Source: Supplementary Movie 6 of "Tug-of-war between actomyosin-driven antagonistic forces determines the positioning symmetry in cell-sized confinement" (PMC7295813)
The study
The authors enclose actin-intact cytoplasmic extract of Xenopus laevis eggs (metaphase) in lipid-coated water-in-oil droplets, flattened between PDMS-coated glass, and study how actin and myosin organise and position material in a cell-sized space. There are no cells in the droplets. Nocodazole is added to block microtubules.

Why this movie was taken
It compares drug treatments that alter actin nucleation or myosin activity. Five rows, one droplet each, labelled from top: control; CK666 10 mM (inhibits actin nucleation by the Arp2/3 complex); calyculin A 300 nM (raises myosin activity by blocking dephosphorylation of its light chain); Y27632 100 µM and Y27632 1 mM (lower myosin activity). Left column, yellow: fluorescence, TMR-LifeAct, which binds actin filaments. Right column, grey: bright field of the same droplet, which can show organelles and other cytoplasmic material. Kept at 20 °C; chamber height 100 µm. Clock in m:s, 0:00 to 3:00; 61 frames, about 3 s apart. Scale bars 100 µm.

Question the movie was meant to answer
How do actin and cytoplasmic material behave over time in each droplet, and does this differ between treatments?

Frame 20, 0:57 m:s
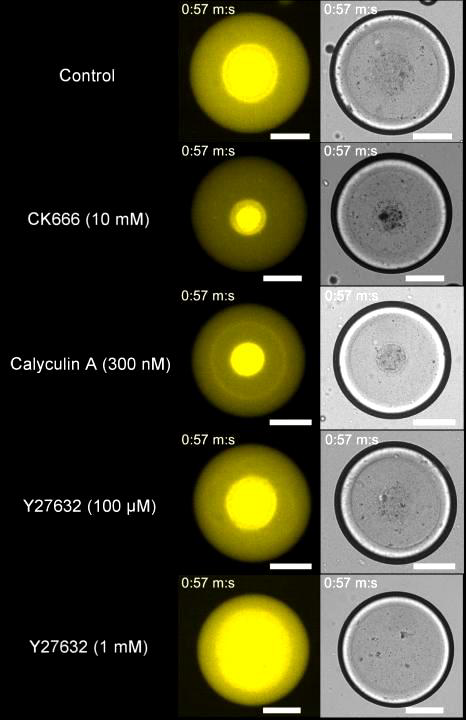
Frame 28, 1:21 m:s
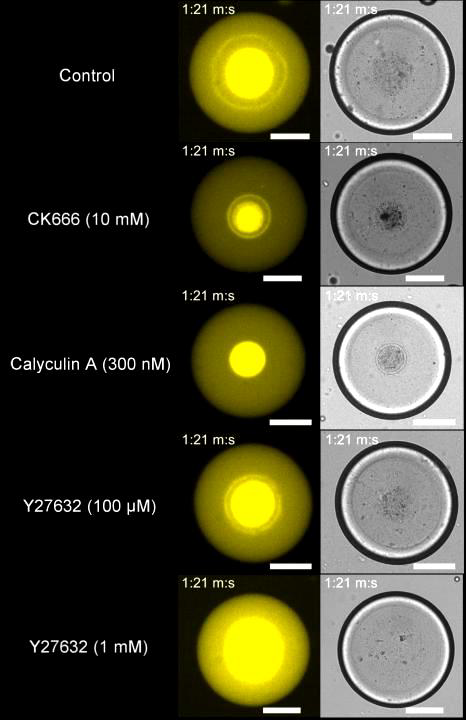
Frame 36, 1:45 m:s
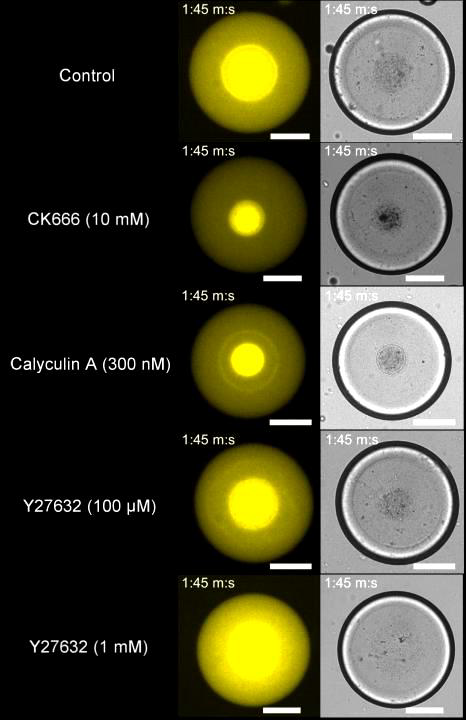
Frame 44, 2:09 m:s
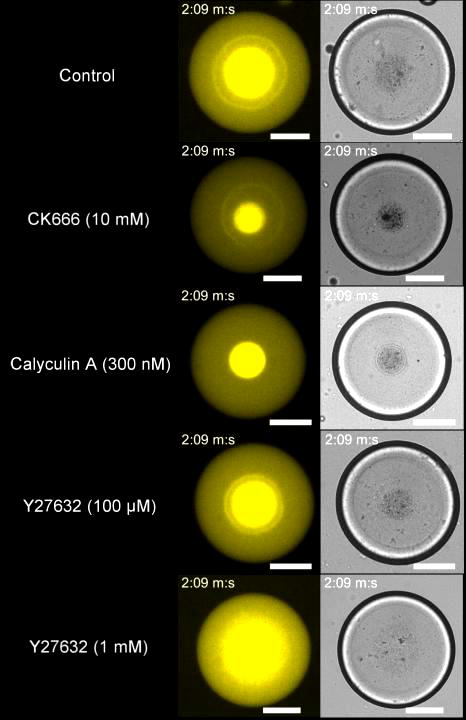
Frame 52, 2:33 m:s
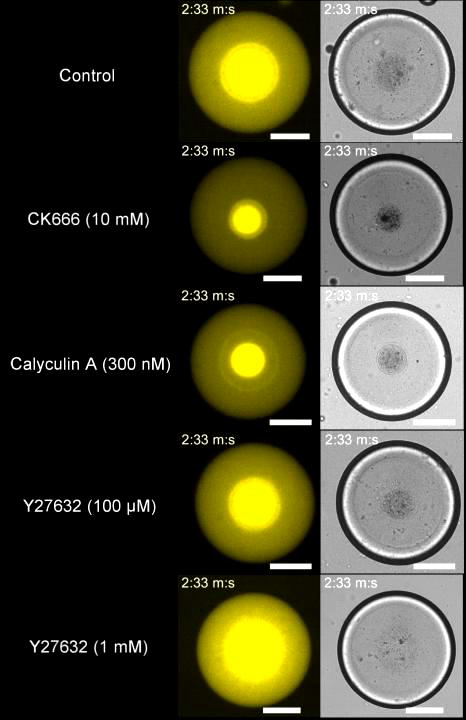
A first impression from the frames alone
Actin rings sweep past peripheral particles without collecting them, although myosin is only partly inhibited. Seen: several isolated dark particles outside the core stay at almost the same place from about 0:45 to 3:00, while at least two complete actin rings form farther out and close inward past them (about 1:06-1:30 and 1:48-2:30). The cargo cluster inside the core meanwhile becomes denser. The notes report stranded particles only at 1 mM, where no distinct rings form; here real rings also leave them behind. Inference: either these particles rest on the glass or droplet surface, outside the moving gel, or the rings are partly travelling fronts of assembly that carry little material across the periphery, or the young peripheral network is too sparse to trap particles. If the second or third holds, ring speed is not transport speed, and cargo clustering is done mainly by the first contraction and by flow inside the core.

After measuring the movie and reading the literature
Rings carry some particles, pass most visible specks
In one droplet with partly inhibited myosin, most of the dark specks that could be tracked stayed put as actin rings passed, but a few at the same distances were carried inward, so the still ones are probably held at a surface, which no height measurement has tested.

What could not be tested comes first: nothing in this movie gives the height of a speck, and no debris outside the droplet could be tracked as a glass reference. The cause proposed below is therefore inference, for one droplet.

In these droplets of frog egg extract, a first contraction gathers cytoplasmic material into a cluster, and actin rings then close on it repeatedly. The first reader saw dark specks stay put as rings passed in the droplet with 100 µM Y27632, and asked whether rings carry material at all.

Most trackable specks do stay. Over 47 ring crossings by 19 specks, 36 shifted no more than 1 px (2.4 µm), and 3 moved outward. The dark speck on the left is still in the camera frame while the droplet drifts 16 µm past it. The group below the core and a speck on the right drift with the droplet and shift at most 0.2 px as rings 3 and 4 cross.

But the rings are not empty. In 8 of 47 crossings a speck moved inward by more than 1 px, and in 4 by more than 3 px. One ran from r=43 to 26 px at about 1.7 µm/s with ring 2, which moved at about 1.5 µm/s. Inside the reader's window, one was passed by two rings and then drawn in behind ring 4 at about 1.0 against 1.6 µm/s; another crossed 18 px from f33 to f61; a third moved partly. The tracker favours still specks, so these fractions understate transport by an unknown amount.

The mixture is not special to Y27632: untreated Supplementary Movie 1 has 23 of 80 tracks inward, 29 still and 10 outward. A test of whether its inward motion is locked to ring passage was not decisive, since a 4-frame shift did as well, and phase-averaged speeds in the main movie were near zero.

The paper already treats the wave as a carrier: its flow field in Fig. 1g was derived from organelles transported by it. It plots ring speed for this treatment at about 1.6 µm/s and shows this droplet, without marking still specks. PMC7173961 reports contraction sweeping particulates and beads into an aggregate.

I think the still specks are mostly held at the wall or lipid surface, because neighbours at the same radii move while they do not slip at all. A leaky ring that misses many loose particles remains a real rival, at about one in four. Ring speed equals particle speed for the best-caught speck and exceeds it for the laggard measured.

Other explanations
1) The young ring network is too sparse or leaky to trap most particles: about 25%. For: 36 of 47 crossings without movement; M1 missed by two rings and slower than the ring; S4 moves partly. Against: M2 and the fourth mover are carried 17-18 px from the same outer region; S2 and S3 show no partial slip (<=0.2 px).
2) Rings are assembly fronts carrying almost nothing: about 5%. For: phase-averaged velocity medians near zero in this droplet and in the control, and the count above. Against: the four >3 px crossings, M2's speed, the paper's bright-field flow field.
3) Peculiar to partial myosin inhibition: about 5%. Against: the mixture in Movie 1 and in other droplets; one droplet per treatment, so rates cannot be compared.
4) Tracking or compression artefact: not for the named specks; likely for some automatic 'still' tracks.

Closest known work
PMC7295813 (source, opened): nearest; already says the waves transport organelles. It does not describe still specks or the fraction carried.
PMC7173961 (passages read): in Xenopus extract droplets contraction sweeps particulates and magnetic beads into an aggregate, with modelled return flow near the boundary; no discrete rings or stuck particles in the passages read.
PMC7759381 (passages read): organelles, ER and F-actin co-move in egg extract, with organelles flowing the opposite way where F-actin is sparse; asters, not rings.
Left as new: only the count of specks passed or carried in one droplet, without a tested cause.

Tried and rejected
Phase-averaged velocity: Movie 1 peaked inward (-0.33 µm/s) 2 frames before the crest, but Y27632 and control medians were near zero, and the shift test in Movie 1 gave two equal minima, so I no longer use it as support. A check assumed 1.2 px/µm; the bar gives 1.18-1.21. Block-matching PIV had too few vectors beyond r=100 px. Outside-debris tracking found none, registration weak. M3/M4 follower jumped between specks. Calyculin centre fit failed late; a fixed centre was used. Tracks on the refractive edge ignored.

